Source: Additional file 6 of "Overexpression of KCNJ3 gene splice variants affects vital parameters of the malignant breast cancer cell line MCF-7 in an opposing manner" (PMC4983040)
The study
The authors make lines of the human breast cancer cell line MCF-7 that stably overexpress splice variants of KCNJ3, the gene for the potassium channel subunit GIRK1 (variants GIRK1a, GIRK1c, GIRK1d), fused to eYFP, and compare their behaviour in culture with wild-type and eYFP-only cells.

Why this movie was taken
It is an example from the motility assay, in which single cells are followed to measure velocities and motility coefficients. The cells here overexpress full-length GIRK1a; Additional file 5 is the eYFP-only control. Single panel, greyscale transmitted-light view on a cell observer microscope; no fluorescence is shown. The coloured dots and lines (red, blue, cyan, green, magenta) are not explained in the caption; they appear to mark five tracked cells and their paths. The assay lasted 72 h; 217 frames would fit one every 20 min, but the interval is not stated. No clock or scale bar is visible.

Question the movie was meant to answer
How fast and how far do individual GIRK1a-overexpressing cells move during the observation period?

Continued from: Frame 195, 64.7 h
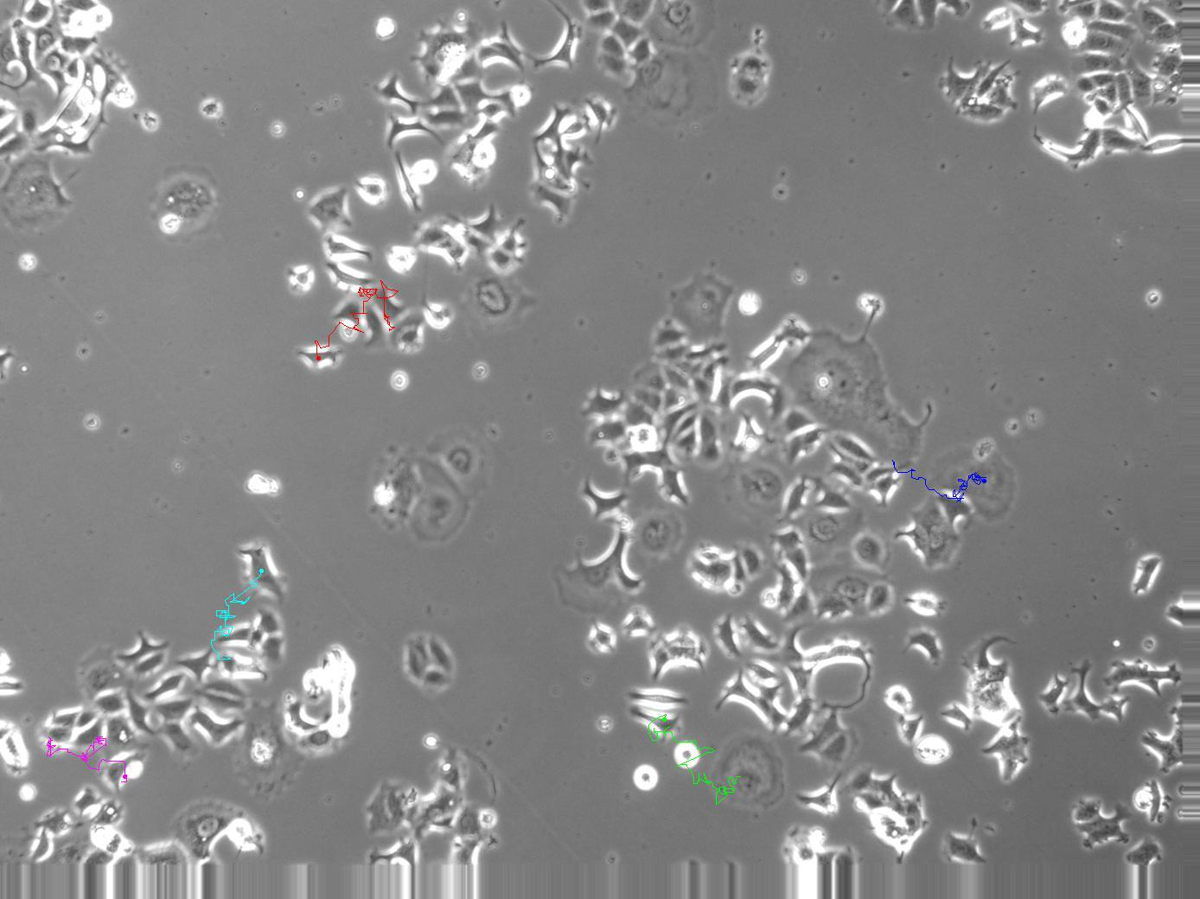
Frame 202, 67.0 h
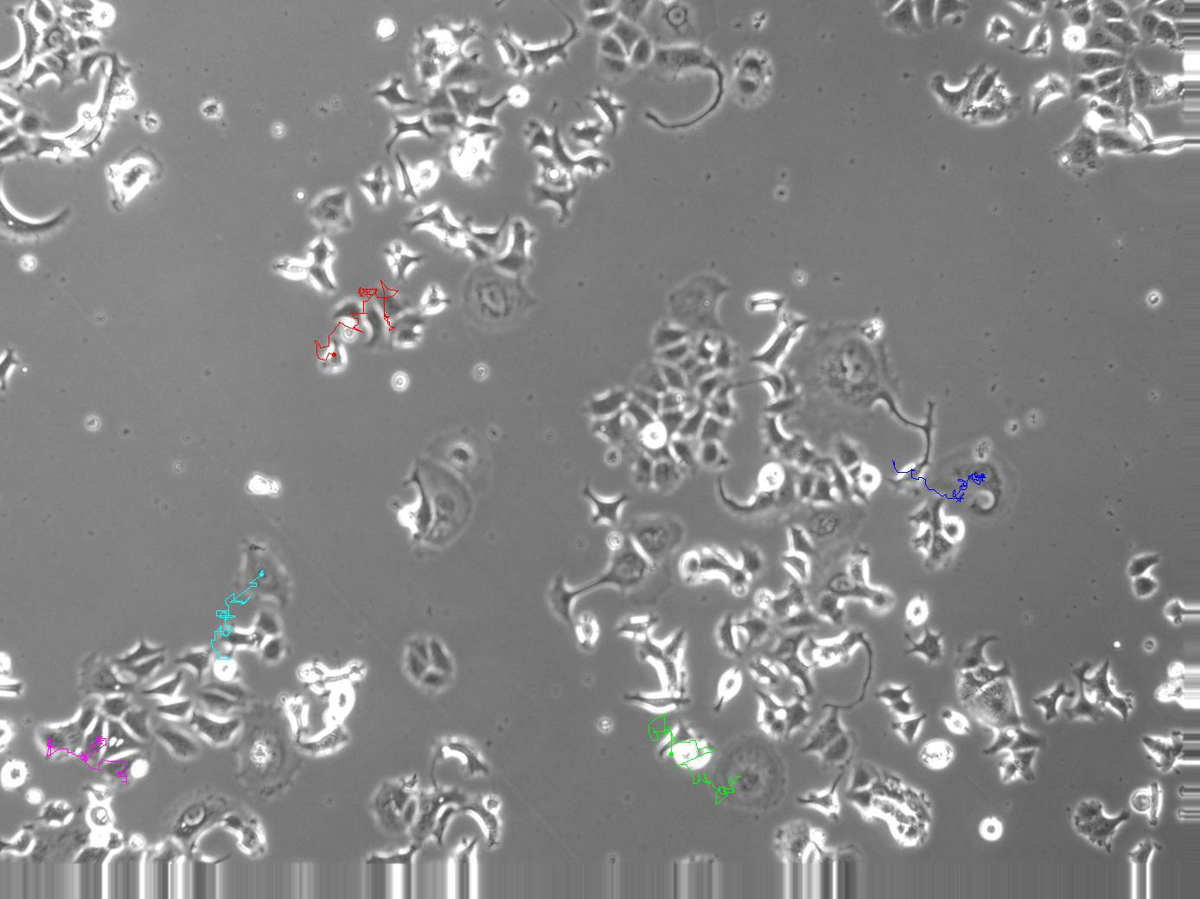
Broad flat cells collapse almost simultaneously in separate places, but cells that collapsed earlier recover. At the top of the field, one draws in by 65.3 h and trails a long hooked tail by 66 h. Another beyond the lone cell becomes a thin arch by 66 h, and one inside the largest island shrinks to a round body with a curved tail by 66.7 h, leaving an open space. Such tails probably mark adhesions that outlast actomyosin retraction. The big flat cell narrows too; its widened lower arm becomes a forked tether by 66.7 h, so that foothold did not advance the cell.

The spiky cell at the tip of the lower-left island respreads around its nearly stationary track end by 67 h. The lone cell alternates between flat and compact, shifting about its own width.

Two separate round cells near the lowermost track come into contact by 65.3 h, so this pair did not arise by division. The uppermost tracked cell rounds by 66.7 h and shifts slightly, while the lowermost track extends briefly toward the round pair; the others gain little distance.

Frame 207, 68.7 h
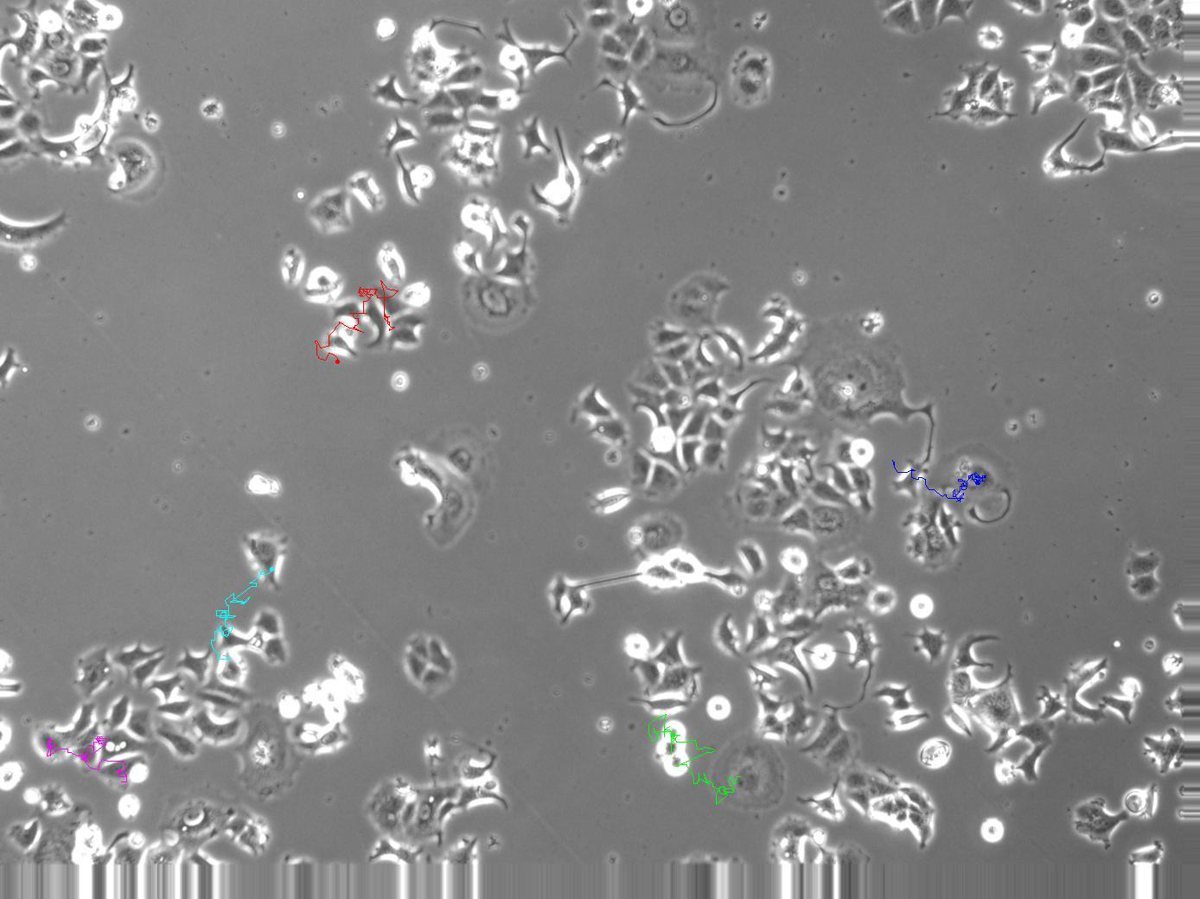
Stretched cells are again recoiling onto their strongest anchors while earlier collapses reverse. Beside the largest island, a flat cell with one long arm becomes concave by 67.7 h and a taut arc by 68 h. It then straightens, and by 68.7 h its mass is gathered among its right-hand neighbours, with a thin tether still reaching the far anchor. This sequence suggests actomyosin shortening, then loss of an intermediate adhesion.

The respread cell at the tip of the lower-left island collapses again by 67.7 h and compacts, with little track gain. The spiky cell lengthens along the flat pair, and the larger flat cell narrows abruptly after 68.3 h, so contact may be deforming it once more.

Spreading refills the largest island's open space by 68 h, as the cell with the curved tail apparently flattens. The big flat cell widens, and the lone cell becomes a disc by 68.3 h. More cells round near the uppermost track, but all five tracked cells move little.

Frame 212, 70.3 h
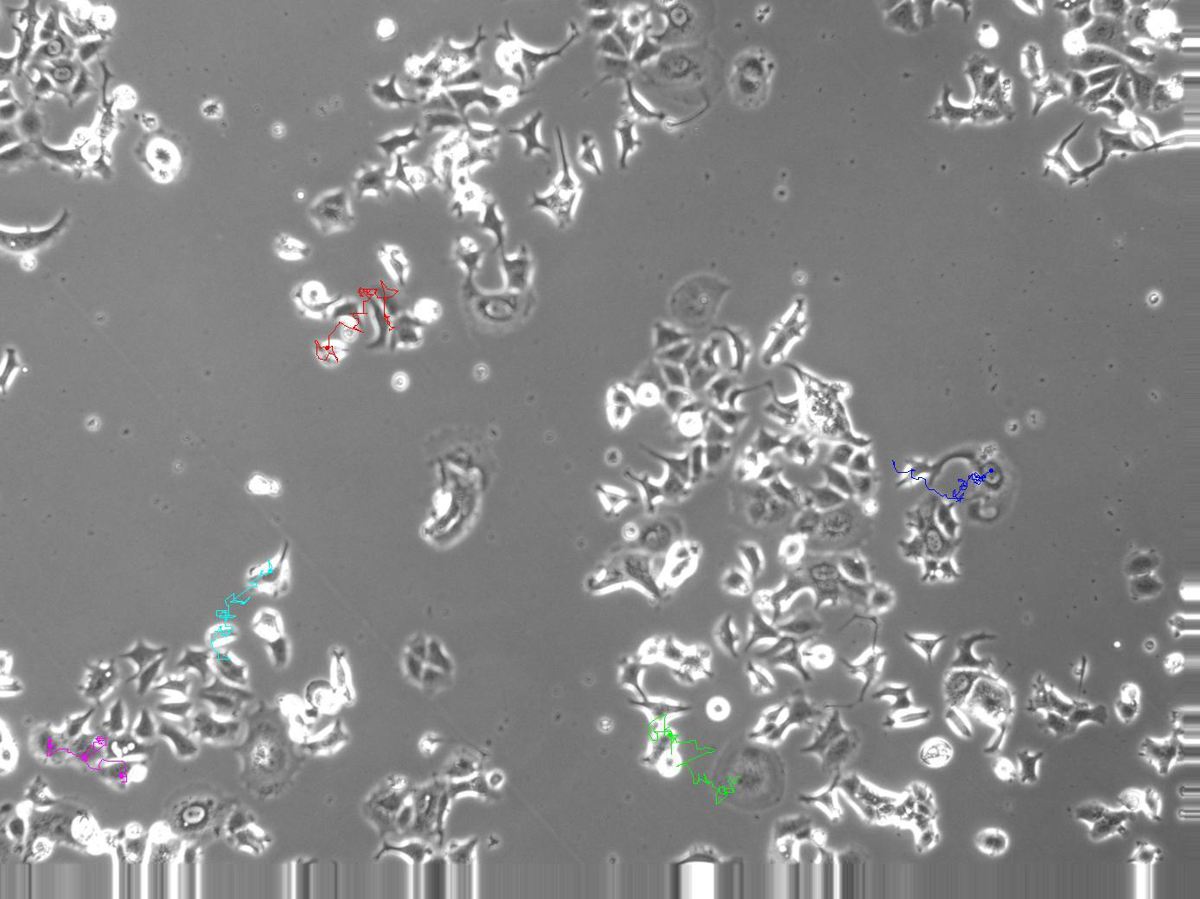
The big flat cell finally loses its far anchor and recoils, showing that its long-lived adhesion had been holding it extended under load. Its lower arm still reaches the tracked cell's group at 69.7 h, has a free, bright tip by 70 h, and by 70.3 h the whole cell is a compact, textured body against the sheet. Release before collapse fits integrin failure followed by rapid actomyosin shortening. The tethered cell beside the island instead reels in its far end after about 69.3 h, becoming a short, broad body by 70.3 h.

Contraction also draws the flat pair and its spiky neighbour into one narrow mass, strengthening the idea of mechanical coupling, though overlap hides the borders. The lone cell goes from disc to crescent to bar, then a ring-like round body.

Near the lowermost track, sheet cells bow into arches by 69.7 h and crumple, while the upper cell of the round pair becomes irregular, suggesting partial respreading. All five tracked cells gain little distance.

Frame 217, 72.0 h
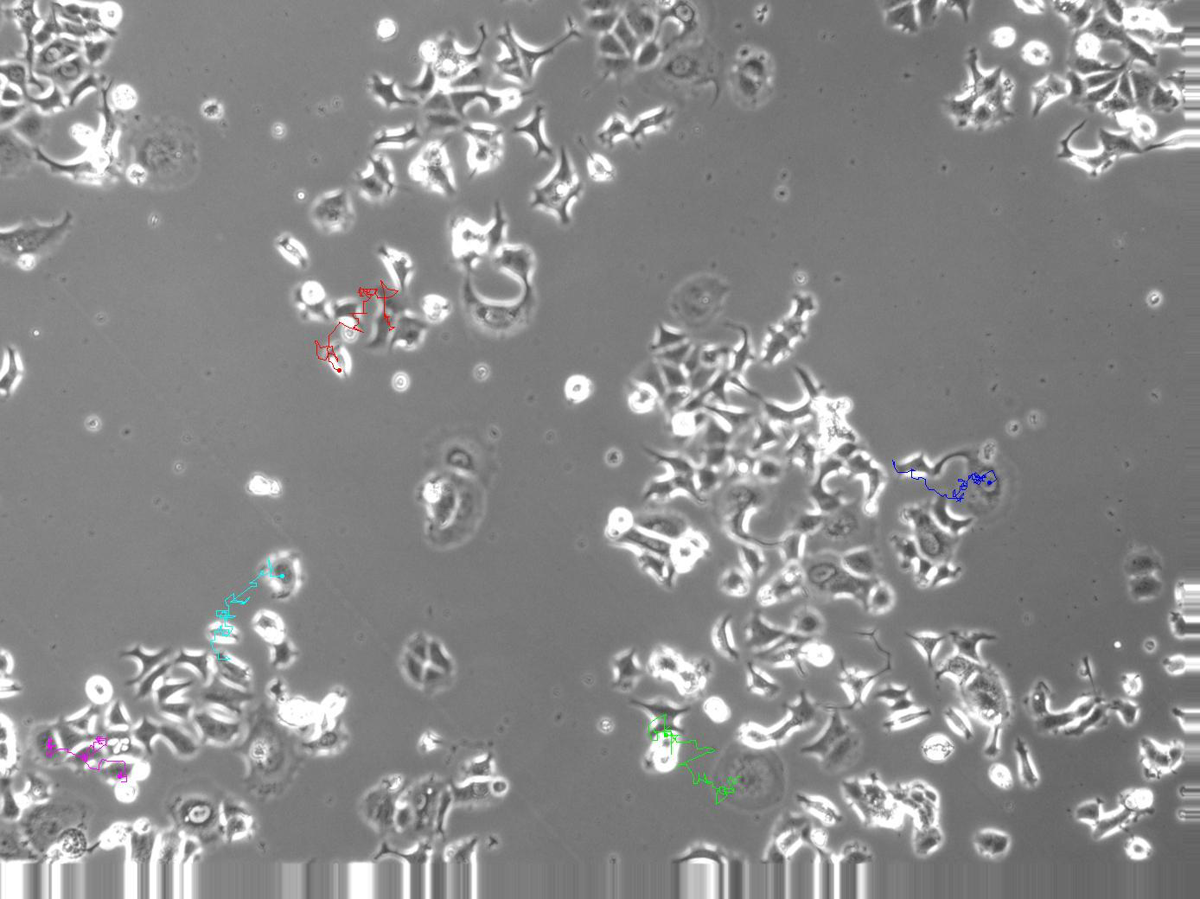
The system ends as it has behaved for two days: contraction and respreading alternate, and little of that activity becomes travel. Inside the largest island, a broad cell arches by 71 h and by 71.7 h is a crescent trailing a thin, curved thread around a new gap, as expected when actomyosin shortens against a few lasting adhesions. The big flat cell stays compact. At that island's opposite margin, one cell rounds and sits clear of its neighbours by 71.7 h, probably loosely attached or detaching.

Elsewhere contraction reverses. The lone cell spreads from a ring to a thin disc by 70.7 h, the arched cell beyond it flattens, and the flat pair regains thin margins, so its deformation was again temporary.

The tip cell of the lower-left island rounds by about 71.3 h, and the uppermost tracked cell elongates and moves about its own width. The finished tracks are tortuous, with ends separated by only about two to three compact cell widths. GIRK1a-expressing cells therefore move, but with poor persistence; whether GIRK1a changes this requires the control.

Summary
MCF-7 cells grip the substrate through integrins, hold neighbours probably through E-cadherin, and change shape by actin protrusion and actomyosin contraction. These mechanisms are inferred, since nothing is labelled. Up to about 17 h, spreading dominated: rounded cells and piled clusters flattened and islands fused, although one fragment broke off the largest island by 10.7 h before rejoining. From about 21 h, tension opened the largest island from within, and a strand broke between 28.3 and 29.3 h. Resealing by 34 h and fusion with neighbouring islands by 47 h showed that contact loss was reversible. From about 45 h, broad cells repeatedly collapsed into crescents or tethered bodies, then often respread; one long-held anchor released at about 70 h. Meanwhile the culture became denser. Cells entering the field may contribute, but an isolated round body showed an internal border from 53 h and was a bordered group of about four cells by 64.7 h, which favours proliferation. Strong shape change mostly yielded little travel.

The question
Partly answered. All five tracked cells move, but along tortuous paths. At 72.0 h their ends lie only about two to three compact cell widths from their starts, roughly one sixth of the path drawn. Speed is uneven: the cell at the largest island's margin gained most of its distance before 25 h, whereas the lower-left island's tip cell and the uppermost cell gained much of theirs after 51.7 h. In the eYFP control movie, five tracked cells cover on average about half the path and half the net distance, with the same ratio of the two. This assumes equal magnification and frame interval. So the GIRK1a cells look nearly twice as fast but no more persistent, which agrees with a pro-motility effect without proving one: there are five cells per line from one field each, the tracks include positioning jitter, and the GIRK1a culture starts more clumped. Without a scale bar or stated interval, absolute velocity and motility coefficients cannot be given.

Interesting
1. The untracked lone cell ended roughly three to four times farther from its start than the tracked cells did while cycling between disc, crescent and bar. Freedom from neighbours may let contraction produce travel, although it carried small round bodies and neared another sheet late on. The distance is fairly certain, the cause is not, because the flat isolated cells stayed put. Track many single and contacting cells, with and without E-cadherin blocking.

2. Broad cells lost most of their area within 20 to 60 minutes, often leaving tethers, then respread. This probably reflects actomyosin pulses against slow-turnover adhesions. A broad cell in the eYFP control also draws into crescents and respreads, so the behaviour does not require GIRK1a; whether GIRK1a makes it more frequent is open. Image myosin and paxillin, and block GIRK with tertiapin-Q in both lines. ROCK inhibition would test contractility, but in MCF-7 it also disrupts junctions and increases migration (PMC3921164), so single cells are the better test.

3. Some cells became far larger and flatter than their neighbours, and the isolated flat pair did not visibly increase in number after forming. Senescence or polyploidy could explain this, but size alone is weak evidence, and the eYFP control contains a similar flat cell. Test β-galactosidase activity, p21, DNA content and EdU uptake, against the control.

